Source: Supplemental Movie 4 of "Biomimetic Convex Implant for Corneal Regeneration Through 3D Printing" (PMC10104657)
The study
The authors print flat and dome-shaped (convex) implants from gelatin methacrylate and collagen, grow rabbit corneal epithelial cells on them, and ask how surface slope affects the cells. The dome is divided into Parts I to IV, from the mild slope at the top to the steepest.

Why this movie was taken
It is part of the comparison of nuclei on flat and sloped surfaces. Cells were cultured for 5 days, fixed and stained with DAPI (blue, DNA), then imaged by confocal microscopy as z-stacks with 1 µm steps. Fixed cells do not move, so the frames probably step through depth rather than time, though the paper does not say this of the movie. Single panel; the red boxes are unexplained. No clock or scale bar is visible.

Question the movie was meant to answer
What are the shape, volume and DAPI intensity of nuclei on this surface?

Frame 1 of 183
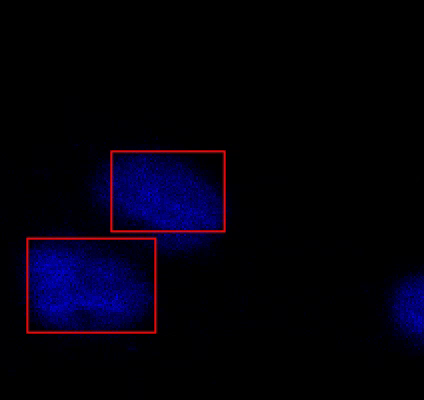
These are nuclei of rabbit corneal epithelial cells grown for five days on a printed gelatin methacrylate-collagen implant, then fixed, so nothing here is alive or moving. In adherent cells generally, integrins grip the matrix and pull on actomyosin, and LINC complexes pass that tension to the lamina-stiffened nuclear envelope. Spread cells tend to press their nuclei flat, while curvature can shift that load and change nuclear shape, volume and chromatin packing. DAPI binds DNA, so its outline gives nuclear shape, its extent through depth gives volume, and its brightness reflects DNA content and compaction. The experiment asks how these differ with surface slope. The same stack is also supplied as the third supplemental movie, listed as Part IV nuclei, so the surface is probably the steep Part IV, though that rests on labels alone.

At this plane three nuclei are present, two neighbours and a third cut off by the field edge, separated by unlabelled space that probably holds cytoplasm or bare implant. The two neighbours are ovals of nearly equal size; in the lower one DNA signal is stronger at one end and along its lower flank. All are dim with soft borders, which suggests the section grazes the top or bottom of each nucleus rather than its middle. Low brightness here therefore cannot yet be read as loosely packed chromatin.

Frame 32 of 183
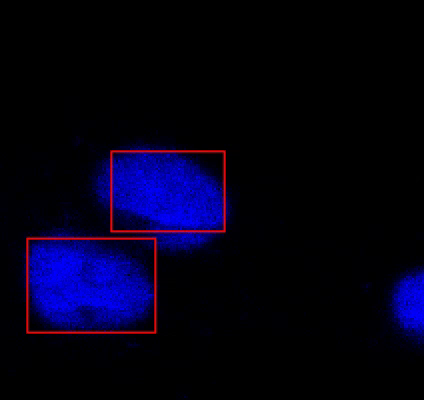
The section has probably moved deeper into the nuclei, toward their DNA-rich middles: DAPI signal rises strongly in all three and their borders sharpen. In fixed cells this is more chromatin entering the focal plane, not chromatin condensing, and it supports the earlier reading that the first plane only grazed them.

The outlines gain little more than a tenth in area as the signal climbs. This is a single change of section, since the earlier view was held until now, so so small a gain cannot yet tell a flattened nucleus from a tall one, and blur along the depth axis can hide tapering. The distant third nucleus brightens with the pair, so all three sit at similar heights; that hints at a locally level surface but does not rule out a slope.

Internal structure is clearer too. The upper nucleus has a dense lower flank bordered by a dimmer lobe, perhaps a fold in the envelope or an underlying nucleus, although the drawn frame line crosses here and exaggerates the border. The lower one keeps a DNA-poor notch near its lower edge, possibly a nucleolus or an indentation.

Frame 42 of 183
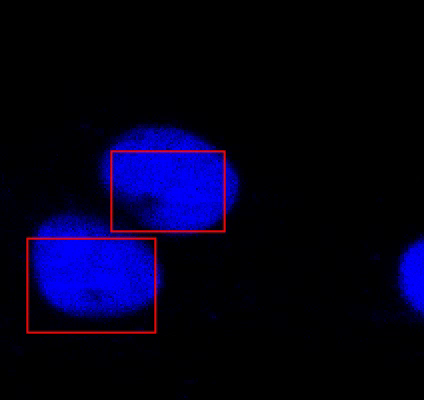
The section probably reaches still more DNA-rich levels: DAPI signal rises and borders sharpen in all three nuclei, which still brighten together. Their brightest regions, about a tenth of the nuclear area, now reach the detector's limit, which begins to hide differences in chromatin packing there.

The upper nucleus now reads as one kidney-shaped body. Its formerly dim lower lobe has joined the bright mass, leaving a DNA-poor indentation on the side facing its neighbour. This favours a folded or indented envelope over the underlying nucleus I suggested earlier. In the lower nucleus, the DNA-poor notch becomes a shallower pocket with chromatin around it, consistent with the section leaving a nucleolus, though an envelope dent remains possible.

All three nuclei jump in nearly the same direction, the pair by about an eighth of a nuclear length and the distant one by about a fifth. Faint DNA-stained specks outside the nuclei jump with them by similar amounts. Small specks would simply fade in place if tilted bodies were being sectioned, so the whole specimen has probably shifted, and perhaps turned slightly, between sections. The jump is therefore no evidence of cells migrating or of nuclei leaning on a slope.

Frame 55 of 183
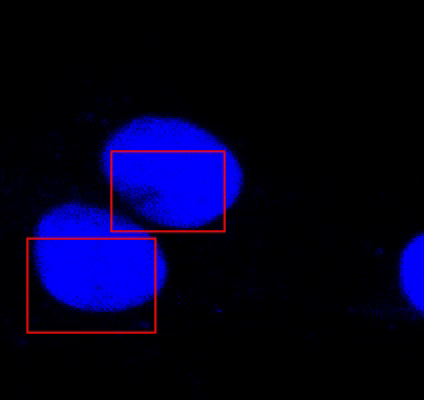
The section has probably come close to the broad middle of these fixed nuclei: DAPI signal first holds steady, as if one section were being displayed, then is higher in all three, with outlines about an eighth larger in area. About half of the nuclear area is now saturated, so DAPI intensity here says little about chromatin packing, and brightness spilling past the edge could add to the apparent widening. The outline alone therefore does not show whether these nuclei are flat or tall.

Chromatin now partly fills the DNA-poor indentation of the upper nucleus, leaving a nearly complete oval. My kidney-shaped description therefore fits only the earlier level; the hollow is probably a local dent on one face, perhaps made by its close neighbour or the cytoskeleton, though a nucleolus near the envelope is possible. The lower nucleus's pocket has almost vanished inside surrounding chromatin, which favours a nucleolus, but saturation could also mask it.

All three outlines shift the same way again, by less than before, and the faint DNA-stained specks around them shift by a similar amount. This again points to specimen drift rather than tilted nuclei.

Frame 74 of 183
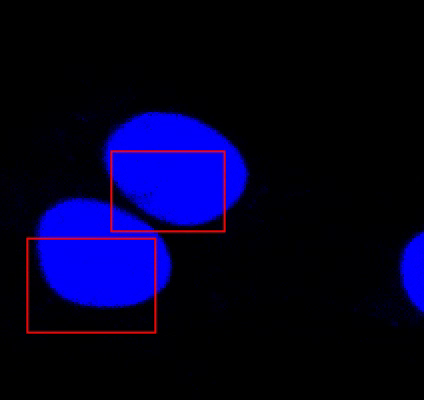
The section now probably lies at or very near the broad middle of these nuclei. DAPI signal holds at first, then rises in two steps until all three are almost uniformly bright with crisp borders, as expected where the sides of a nucleus stand steep to the focal plane. The two complete outlines gain only a few percent in width, as any rounded body would near its widest level, so this does not by itself show flattening; saturation can also sharpen and widen an edge.

Chromatin fills the upper nucleus's indentation from its inner side outward, leaving only a few dim specks and a smooth oval. That supports a shallow dent confined to one face, or a nucleolus at the edge, rather than a fold through the whole nucleus. The lower nucleus's pocket is gone, or masked by saturation.

A clear DNA-free gap now separates the pair, and their facing flanks run nearly parallel. They are probably neighbouring cells packed together, but without a membrane stain a binucleate cell remains possible. The shared shift is now very small and is roughly matched by specks outside the nuclei, which still suits drift rather than tilt.

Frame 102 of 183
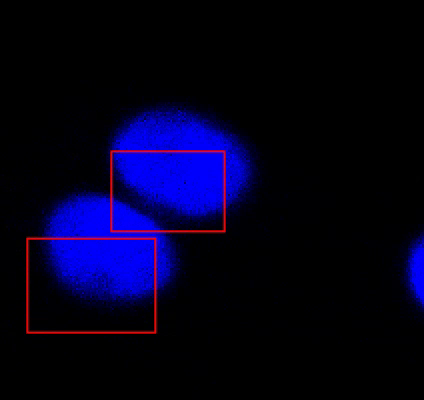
The section has probably passed the broad middle of these fixed nuclei and is now leaving through their opposite faces. DAPI signal holds at first, then falls while the borders of all three soften. Bleaching could dim DNA signal but would not by itself blur the edges, so less chromatin in the focal plane is the better explanation.

Both complete nuclei fade over much of their area, and their bright footprints lose about a sixth of their widest area. That suits rounded rims, but depth blur could mask stronger tapering, so nuclear height stays uncertain. The upper nucleus fades most along its upper rim and the lower one along its lower flank, so their thickness is probably uneven. These unlike patterns weaken the idea of one shared tilt, and the small continuing common shift favours specimen drift without proving a flat surface.

No dent like the upper nucleus's earlier one has reappeared, which supports a feature confined to one face. Parts of the interiors may still be saturated, so chromatin packing remains unreadable.

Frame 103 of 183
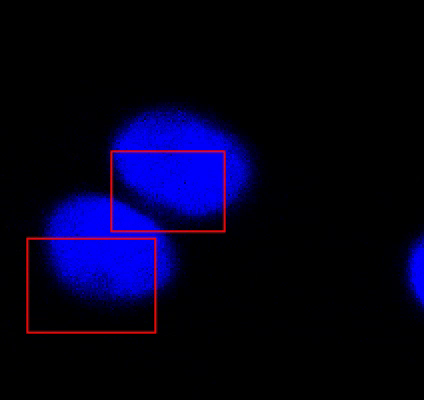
The nuclei do not visibly change over this single frame: all three keep the same outlines, soft borders and DAPI brightness, down to the same dim specks inside the upper nucleus and the same weak lower flank in the lower one. Chromatin in fixed cells would not rearrange anyway, but a new section one micrometre away should alter at least the fine grain of the DNA signal. This is therefore probably the same optical section displayed again, as seemed to happen in the earlier steady stretches.

That matters for nuclear volume: frames cannot be counted as micrometres of depth, so thickness has to come from the number of distinct sections. The pause adds no evidence about flattening, tilt or chromatin packing, and it leaves intact the reading that the section is on its way out of these nuclei.

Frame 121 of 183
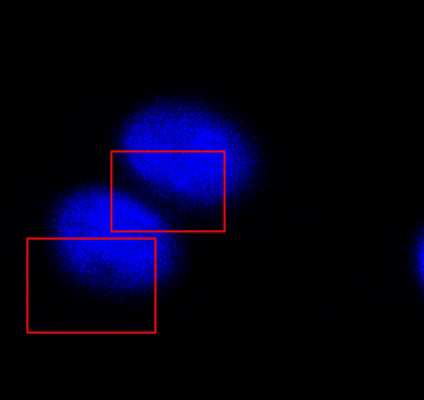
The section is probably still leaving these fixed nuclei through their far faces, taking in less chromatin as it goes: after a hold, DAPI signal falls further in all three and their borders spread into soft halos. Both complete nuclei dim across their whole area and their footprints lose a further sixth, so they are tapering, by an amount that out-of-focus light from the middle could understate.

With less saturation, uneven DNA signal shows again. The lower nucleus stays brighter toward its neighbour, with a dim bay at its lower edge; the upper one keeps a bright central core. Such differences probably reflect local thickness more than chromatin packing. The bay lies near the earlier DNA-poor pocket, so saturation may have hidden a rim indentation in between, which weakens my preference for a nucleolus.

All three nuclei again shift together, carrying the third further out of the field. The specks outside the nuclei have faded, so drift cannot be checked against them here, but it remains the simplest reading.

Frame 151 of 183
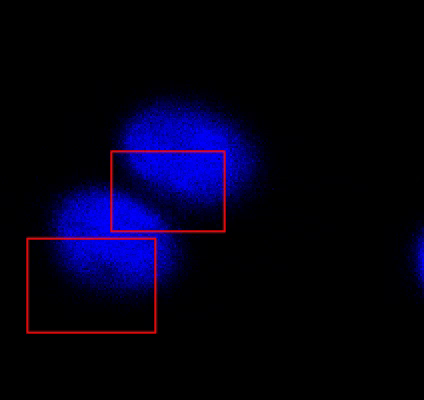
The nuclei do not visibly change over these thirty frames: all three keep the same DAPI brightness, soft halos and positions, and the upper nucleus's bright core and the lower one's dim bay match down to their fine grain. This is probably one optical section held on display, since a further micrometre of depth should alter the chromatin in focus.

The common shift of the nuclei has stopped along with the dimming, so it belongs to the change of section, as the earlier whole-field drift did. Flat versus sloped is not tested by a held view.

This is the tenth distinct section so far. If the published one-micrometre step applies, they span about nine micrometres with chromatin in all of them. That sits poorly with strongly flattened nuclei: on glass, nuclei of a flat human breast epithelial monolayer averaged about four micrometres tall (PMC4726213). Blur and saturation could stretch the apparent height here.

So long a hold may mean the stack ends here, though that is a guess. If it does, the far faces of these nuclei have not been cleared, and a volume from this series would be cut short even as blur inflates it.

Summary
Adherent corneal epithelial cells generally pull on their matrix through integrins and actomyosin, and LINC complexes pass that load to the nuclear envelope. Surface slope could therefore alter nuclear shape and chromatin packing. These cells are fixed, so the movie probably steps through depth rather than recording any response. It shows only ten distinct sections, each held for many frames. With no clock, times are frame numbers.

At frame 1, DAPI shows three dim nuclei, apparently grazed near one face. By frame 42 more chromatin is in focus, revealing a DNA-poor indentation in the upper nucleus and a shallow pocket in the lower. Around frames 74 to 81 the section nears the nuclei's broad middles: both hollows have filled or are masked, and the two complete nuclei are smooth ovals. By frame 103 their borders soften as the section leaves; at frame 121 they are dimmer, and that section is held to the end at frame 183. All three nuclei shift together between sections, and faint specks around them shift too while visible, so this is probably specimen drift.

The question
The movie answers this partly. Shape is clearest: at frame 74 both complete nuclei are smooth ovals about 1.4 times as long as wide, while frame 42 shows local indentations. Flattening is not established. The short axis grows about two-fifths from frame 1 to the middle, and ten sections at the published one-micrometre step would span about nine micrometres with chromatin throughout, though blur and saturation inflate apparent height.

Volume cannot be measured here: there is no scale bar, and chromatin remains in focus in the first and last sections. DAPI intensity rises to about frame 74 and then falls, reporting mainly section depth; saturation of about four fifths of the nuclear area near the middle hides chromatin packing. The same stack is also supplied as the movie listed as Part IV, so it probably shows the steep surface, but three nuclei alone cannot show a slope effect.

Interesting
First, the two close nuclei face each other with nearly parallel flanks (frames 74 to 151). They could be packed neighbours, recent daughters or a binucleate cell. Confidence in the arrangement is high, in its cause low. Membrane or E-cadherin staining and an EdU pulse before fixation would help.

Second, each complete nucleus has a DNA-poor hollow toward the first-imaged face (frame 42), absent or masked at frame 74. It could be a nucleolus or an envelope dent. On convex surfaces, actin bundles groove the nuclei of human mesenchymal stem cells (PMC5323878), but no actin is shown here. Confidence is moderate for the hollows, low for their identity. Fibrillarin, lamin and actin staining in an unsaturated stack would distinguish these.

Third, all three nuclei are brightest within about one section of each other, which suggests locally level ground, unexpected if this is the steepest part. In the other nuclear movie, presumably the flat implant, nuclei come into focus from nearly the first section to the last. The implant may have been tilted when mounted, those cells may be stacked, or the labels may be exchanged. Confidence is moderate in the focus pattern, low in its cause. Implant reflectance imaged with the nuclei would test it.

